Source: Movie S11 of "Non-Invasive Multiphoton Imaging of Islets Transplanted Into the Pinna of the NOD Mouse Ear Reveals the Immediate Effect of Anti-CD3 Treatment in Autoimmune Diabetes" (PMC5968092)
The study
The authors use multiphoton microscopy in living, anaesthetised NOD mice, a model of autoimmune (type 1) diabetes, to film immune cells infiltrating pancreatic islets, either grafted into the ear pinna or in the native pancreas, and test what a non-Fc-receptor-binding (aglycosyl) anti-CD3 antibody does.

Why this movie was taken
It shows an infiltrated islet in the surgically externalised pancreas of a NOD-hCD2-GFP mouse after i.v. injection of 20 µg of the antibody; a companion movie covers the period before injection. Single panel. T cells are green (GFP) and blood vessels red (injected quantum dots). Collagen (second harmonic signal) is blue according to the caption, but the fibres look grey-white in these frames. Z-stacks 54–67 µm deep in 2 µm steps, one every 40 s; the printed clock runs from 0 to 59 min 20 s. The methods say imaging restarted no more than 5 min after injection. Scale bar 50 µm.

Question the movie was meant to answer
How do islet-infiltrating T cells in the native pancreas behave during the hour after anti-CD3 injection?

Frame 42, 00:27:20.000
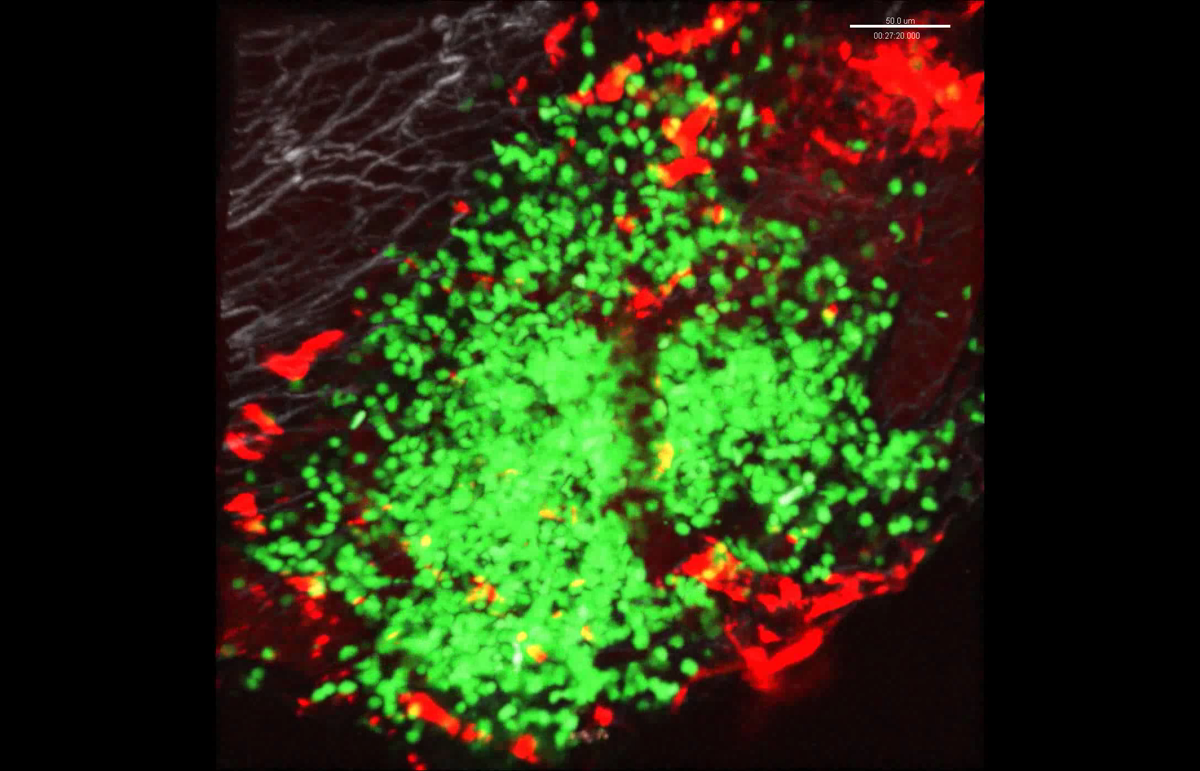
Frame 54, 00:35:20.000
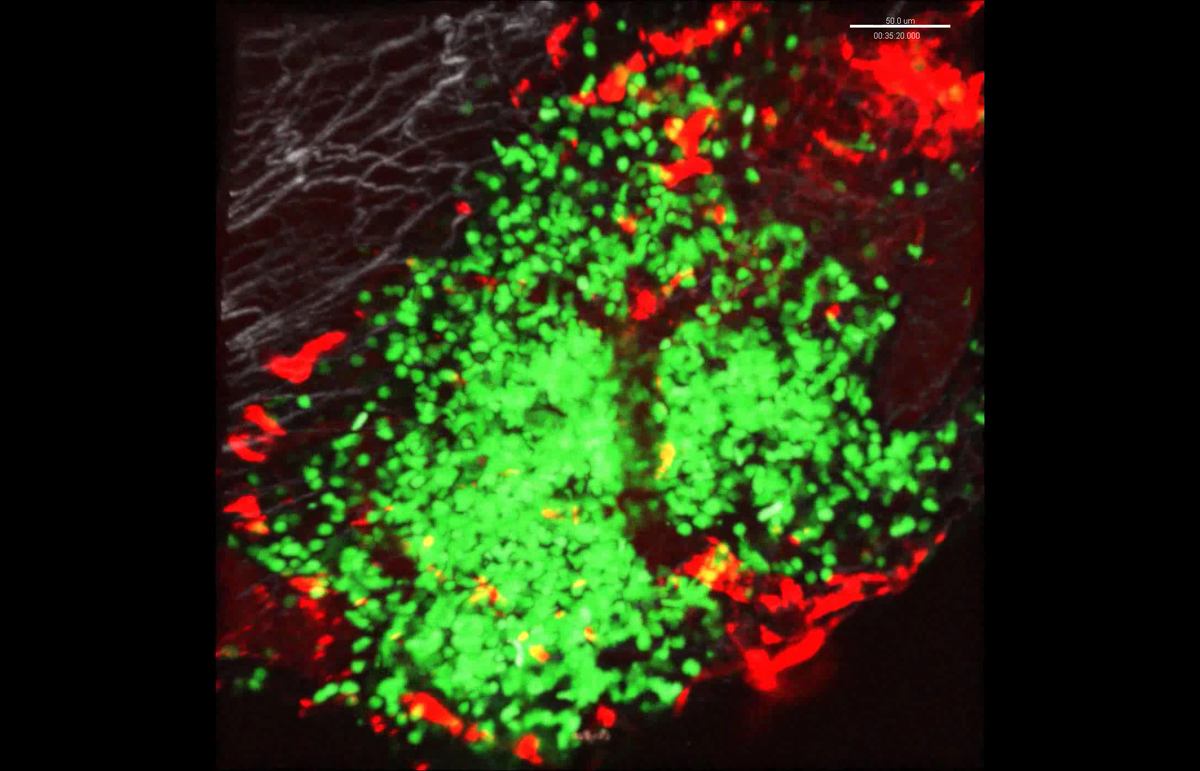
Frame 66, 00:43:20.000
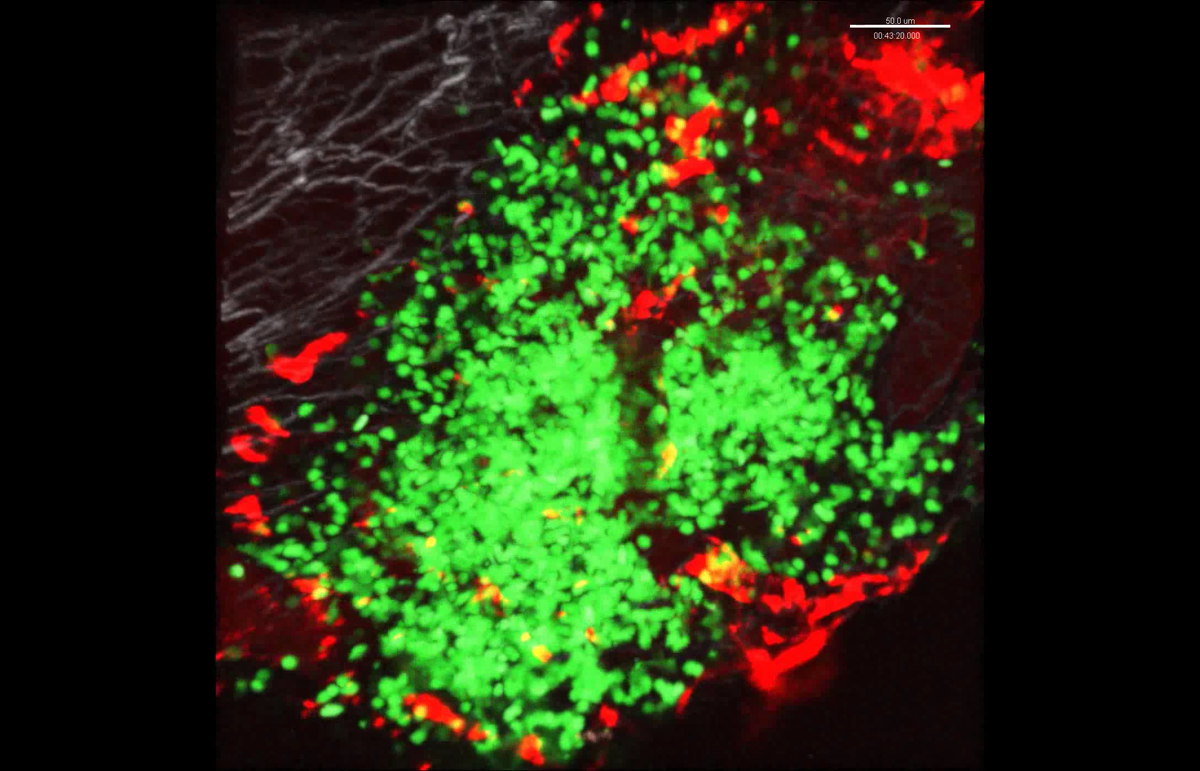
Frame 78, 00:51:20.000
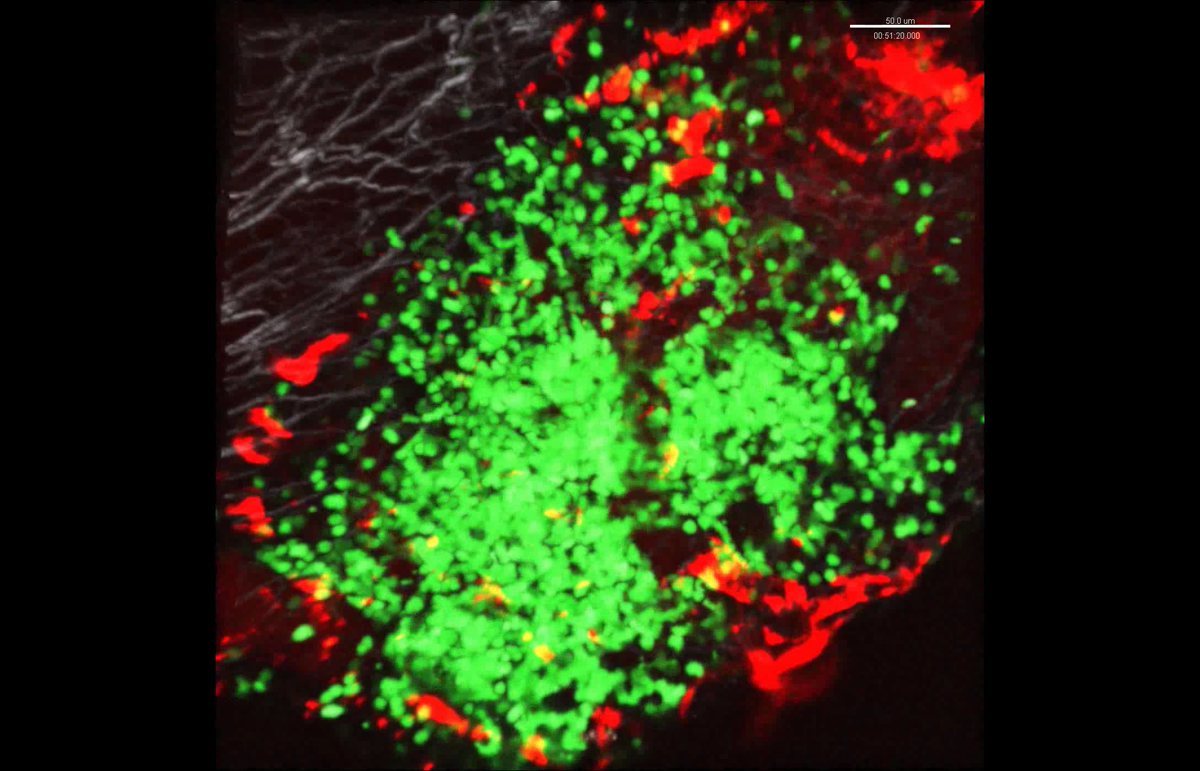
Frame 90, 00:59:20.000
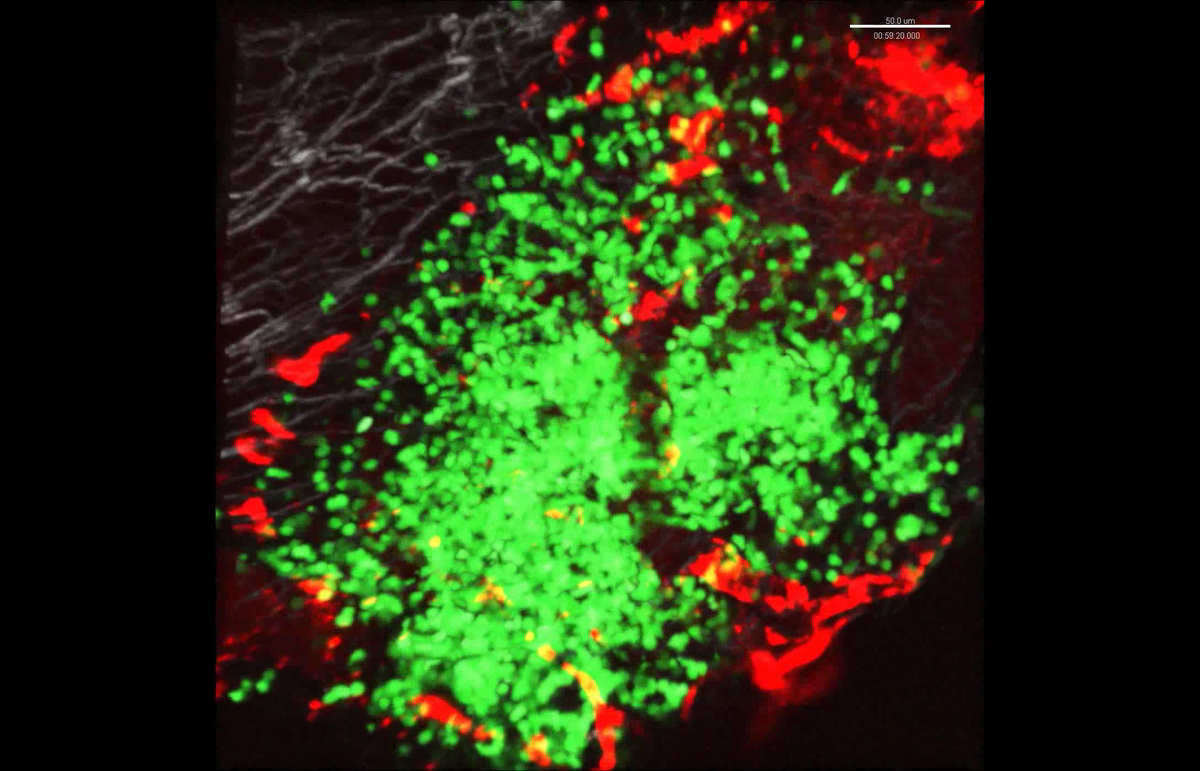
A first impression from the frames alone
A pale round cell approaches the dot body without elongating and ends up against it. A pale round cell creeps about 11 µm in 7 min and then about 10 µm more toward the shape-changing dot body, and is at its edge by the last frames. It stays round, unlike the crawling T cells nearby. A similar pale round cell sits further back in the loose zone from about frame 3 to frame 49. It could be the same cell on an hour-long approach, but continuity through frames 50-68 is not secure. Slow directed movement without polarity could be chemotaxis, or passive retrieval of a stressed cell by a phagocyte process. Capture of a T cell would matter for interpreting anti-CD3.

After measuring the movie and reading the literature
Round T cell creeps up to red cell
In an inflamed mouse islet after anti-CD3, one bright T cell sits almost still for about half an hour, then creeps roughly 27 µm, nearly round for most of it, and ends beside a red, shape-changing body; with one case and no depth or death marker, attraction, capture and chance meeting cannot be told apart.

What is missing comes first. This is one cell, one event and one projected film. Depth, cell death and the identity of the red body cannot be tested here, so only the movement is established.

The movement is real. Tracking backward from frame 90 and forward from frame 3 gives the same path, and stills of the doubtful interval show one continuous cell. Corrected for drift, it covers 10.4 µm in frames 69-79 and 9.4 µm in frames 79-90, as the first reader said. The full track changes the story: the cell shifts 6 µm, sits for about 27 minutes, then travels 27 µm in the last 23 minutes. It is nearly round while travelling, but was more oval during the pause. A stationary neighbour moves under 1 µm and the surroundings flow about 1 µm, so drift did not carry it. It is 1 of 4 trackable round blobs that moved over 10 µm; a less regular cell elsewhere went farther, 33 µm.

Was it attracted or captured? Its heading fitted the body for about ten minutes, then its last steps slid along the edge. Of six other blobs near the body, five leaned toward it in frames 48-69 but only one in frames 69-90, so there is no steady pull on neighbours. No second arrival was found: 1 of 74 tracked blobs in the last window, 0 of 261 before. That makes the event unusual among slow trackable cells, but the tracker misses fast ones. Red connected to the body reaches the cell only around frame 84, after most of the travel, which counts against retrieval; yet small red specks lie near it from frames 72-76 and might belong to a process out of view. Late brightening could mean condensation or less overlap. Paleness is not ill health in itself, since another pale cell is long, thin and crawling.

The pre-antibody film of this islet had no comparable mover or body, and my tracker does not reproduce the paper's motility gain, so I draw no conclusion about the drug.

Fig 4 and the text report population motility only; the supplement covers ear grafts. The nearest paper describes paused T cells and process-bearing CD11c+ cells in the living pancreas; islet macrophages that sample blood particles are also known. What is left as new is a single trajectory. I read it as a slow T cell resuming movement and meeting a probable phagocyte, at about 55%.

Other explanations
1) Chemoattraction to the body, about 20%. For: cosine of heading to bearing 0.82-0.90 in the four 80-s steps of frames 69-81, then 0.97 and 0.88; 5 of 6 other blobs within 50 µm leaned toward the body in frames 48-69 (mean +1.5 µm). Against: only 1 of 6 others did in frames 69-90 (mean -0.65 µm), 6 of 10 and 5 of 9 in earlier windows; heading is 18 degrees off the bearing over frames 55-88, last step -0.6; a straight path of random heading from 26 µm would meet the body in about 14% of cases, for an event picked after its outcome.
2) Retrieval of a stressed or dying cell by a process, about 13%. For: round while moving, late brightening, red specks nearby from frame 72-76, red around it at the end. Against: connected red arrives only at about frame 84; no engulfment or fragmentation seen. A thin or untraced process could be invisible.
3) Individual pushes from neighbours, about 9%: ring flow about 1 µm, but the method underestimates.
4) Tracking or drift artefact, about 3%.
Separately, the cell and body may lie at different depths: contact is about 50:50 under any of these.

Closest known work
Nearest: PMC3009738 (passages opened). Same: living pancreas, T cells with variable speed and arrest, slow CD11c+ cells extending and retracting processes. Differs: different diabetes models, no anti-CD3, no single T cell followed to a tracer-filled body in the passages read. What is left as new is only this one trajectory.
PMC5938291 (passages opened): islet macrophages anchored at vessels with active filopodia capturing blood particles; a plausible identity for the red body. Explanted islets of non-diabetic mice, no T cell approach filmed.
PMC6365440 (passages opened): intravascular T cells beside perivascular CD11c+ cells in NOD islets; differs in being inside vessels.
PMC8185276 (not opened, abstract opening only): phagocytosis by pancreatic macrophages; bears on the capture rival.

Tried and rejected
Rejected: tissue drift and bulk flow; linking of different pale cells; paleness as proof of death; a continuous hour-long approach. Searched for a second arrival at any large red object: 0 of 261 track-windows before frame 69, and only this cell after. Could not use: Sytox movie S3 to calibrate pale cells; S10 as a full negative control. Dropped from my first draft: that S10 versus S11 agrees with the paper's motility gain. My tracker's median net displacement is no higher after antibody (0.9-1.6 µm) than before (1.3-1.4 µm), so it neither reproduces nor tests that result. Literature searches for filmed retrieval of dying lymphocytes or rounded T cell migration found no close match.

